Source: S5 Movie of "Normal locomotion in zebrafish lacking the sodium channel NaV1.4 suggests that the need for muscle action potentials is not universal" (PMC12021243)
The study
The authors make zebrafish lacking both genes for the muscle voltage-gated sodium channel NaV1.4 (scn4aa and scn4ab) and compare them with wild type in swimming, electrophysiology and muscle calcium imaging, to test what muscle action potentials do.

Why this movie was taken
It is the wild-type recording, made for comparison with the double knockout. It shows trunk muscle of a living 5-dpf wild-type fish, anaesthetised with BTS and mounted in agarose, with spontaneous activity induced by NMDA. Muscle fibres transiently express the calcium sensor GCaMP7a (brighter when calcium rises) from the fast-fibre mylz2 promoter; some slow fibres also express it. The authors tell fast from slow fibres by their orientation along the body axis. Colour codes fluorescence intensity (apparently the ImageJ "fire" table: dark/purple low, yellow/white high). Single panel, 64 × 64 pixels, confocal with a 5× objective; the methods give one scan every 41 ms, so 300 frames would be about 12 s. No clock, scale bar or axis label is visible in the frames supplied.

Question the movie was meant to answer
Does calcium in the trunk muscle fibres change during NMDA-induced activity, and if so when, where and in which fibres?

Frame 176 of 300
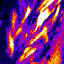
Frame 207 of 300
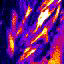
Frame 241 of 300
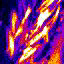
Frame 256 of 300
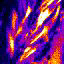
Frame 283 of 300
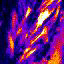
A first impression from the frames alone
Small fibre sets fire in turn before the whole group fires. Seen: the short pair brightens at 214 while both steep fibres stay flat, one oblique fibre stands out at 231, the long thin fibre at 240, and nearly all fibres at 241. The notes place the partial steps at 213-214, 229 and 236, gaps too long for line-scan timing. Inference: these sets may be the labelled parts of individual motor units, firing separately during a weak spinal state. The 213-214 set includes fibres far apart, which argues against simple spread between neighbours. Spontaneous transmitter release or fibre excitation remains possible.

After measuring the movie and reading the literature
Fish muscle fibres fire in changing subsets
In one young zebrafish whose nerve circuits were chemically excited, changing groups of trunk muscle fibres showed calcium jumps of their own in at least 6 moments, besides 6 moments when most fibres jumped together; uneven motor nerve drive is the likely but untested cause.

What is untested comes first. Nothing in these files records a motor neuron or blocks its transmitter, so the cause of the small events is inferred. The one test of fixed fibre sets that the movie allows came out against them: sets match no better than shuffled ones (p 0.29).

What is seen is solid. In this one wild-type fish, 19 candidate calcium steps occur in about 12 s. Six involve most fibres, nine involve one to five of the eleven measured regions, and six of those nine hold at every threshold tried. After correction for small body movements, the reader's three steps remain. At 213 the short pair rises with fibres at the upper right while the steep and long thin fibres stay flat. At 229 the upper oblique fibre rises, with a smaller rise in the upper steep one. At 236 the long thin fibre rises with its dim neighbours. At 241 every region rises.

Frame 213 is the most telling. Its two main patches are separate, and lower rows show the step before upper rows, as one event reaching mid-scan would produce. So distant fibres fired within about 41 ms. This fits shared nerve input better than spread or chance release. The other events are weaker evidence: 130 and 236 are each dominated by one continuous patch, which electrical coupling could join, and 229 and 285 could be single fibres.

The story of a sequence leading to the full event is not supported. Limited events are not significantly concentrated before global ones (4 of 9 within 15 frames, p 0.16), and two follow the last one. Nor is there a strict slow-before-fast rule. The authors' slow box rises clearly without the fast box at 130 and 236, but fast rises without slow at 121 and weakly at 297, and at 2 of 12 knockout frames.

The likely reading, at about 65%, is that NMDA drives motor neurons unevenly and different fibre subsets respond. Partial recruitment has been imaged in larval trunk muscle before (PMC11697752), so this is a new example of known behaviour.

The paper states that slow and fast rises are concurrent, yet S6C shows two early slow steps without comment. S6B covers only the first 1.2 s, and the 213 and 229 steps are not plotted. In the knockout, 2 of 9 steps are limited against 9 of 19 here; with one fish of each, that is only a lead.

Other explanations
Spontaneous transmitter release or single-fibre excitability: 18% as main cause. Could explain 228-229 and 285 (one patch of 125-140 px each); a poor fit to 213, where separate patches step in one scan. Untested.
Electrical spread between neighbours: 10%. Larval slow fibres are coupled, and 236 and 130 are each dominated by one continuous patch (339 and 476 px), so spread fits these; it fits 213 poorly.
Motion, focus or display: 4%. Contributes edge signals at 211-214; 213 and 285 each keep one negative patch after registration, 113 keeps three and is not counted. Main patches are positive and persist.
Scan timing: 3%. Explains bottom-first order at 30-31 and the 213/214 split, not gaps of 5 to 15 frames.

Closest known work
Nearest: PMC11697752 (opened, passages). Same: calcium imaging of larval trunk fibres at 5 dpf shows partial recruitment, fewer fibres in weaker movements; it also states slow muscle alone acts in slow swimming. Differs: fast muscle only, evoked behaviours, ordered by depth. Left as new here: unordered, changing subsets within 12 s of NMDA drive in one fish.
PMC4644285 (opened, passages): slow/fast innervation by secondary and primary motor neurons, and slow-fibre coupling.
PMC10656102 (opened, passages): secondary motor neurons have weaker, more variable output; neurons, not fibre sets.
PMC12646802 (opened, passages): slow-muscle calcium entry; no subset events in the passages.
Luna and Brehm 2006, Wang and Brehm 2017, Bello-Rojas 2019: seen only as citations; a search for the last did not return it.

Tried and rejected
Fixed sets (p 0.28, 0.29), run-up to global events (p 0.13-0.41 over four windows), and slow-first order as a rule (counter-examples 121, 297, knockout 153 and 326): none supported. Brightness-based colour inversion dropped as ambiguous. Fibre angles from regions unreliable: pair halves gave 176 and 34 degrees, so fibre types beyond the authors' two boxes are not assigned. The brightest fibre saturates and was left out.

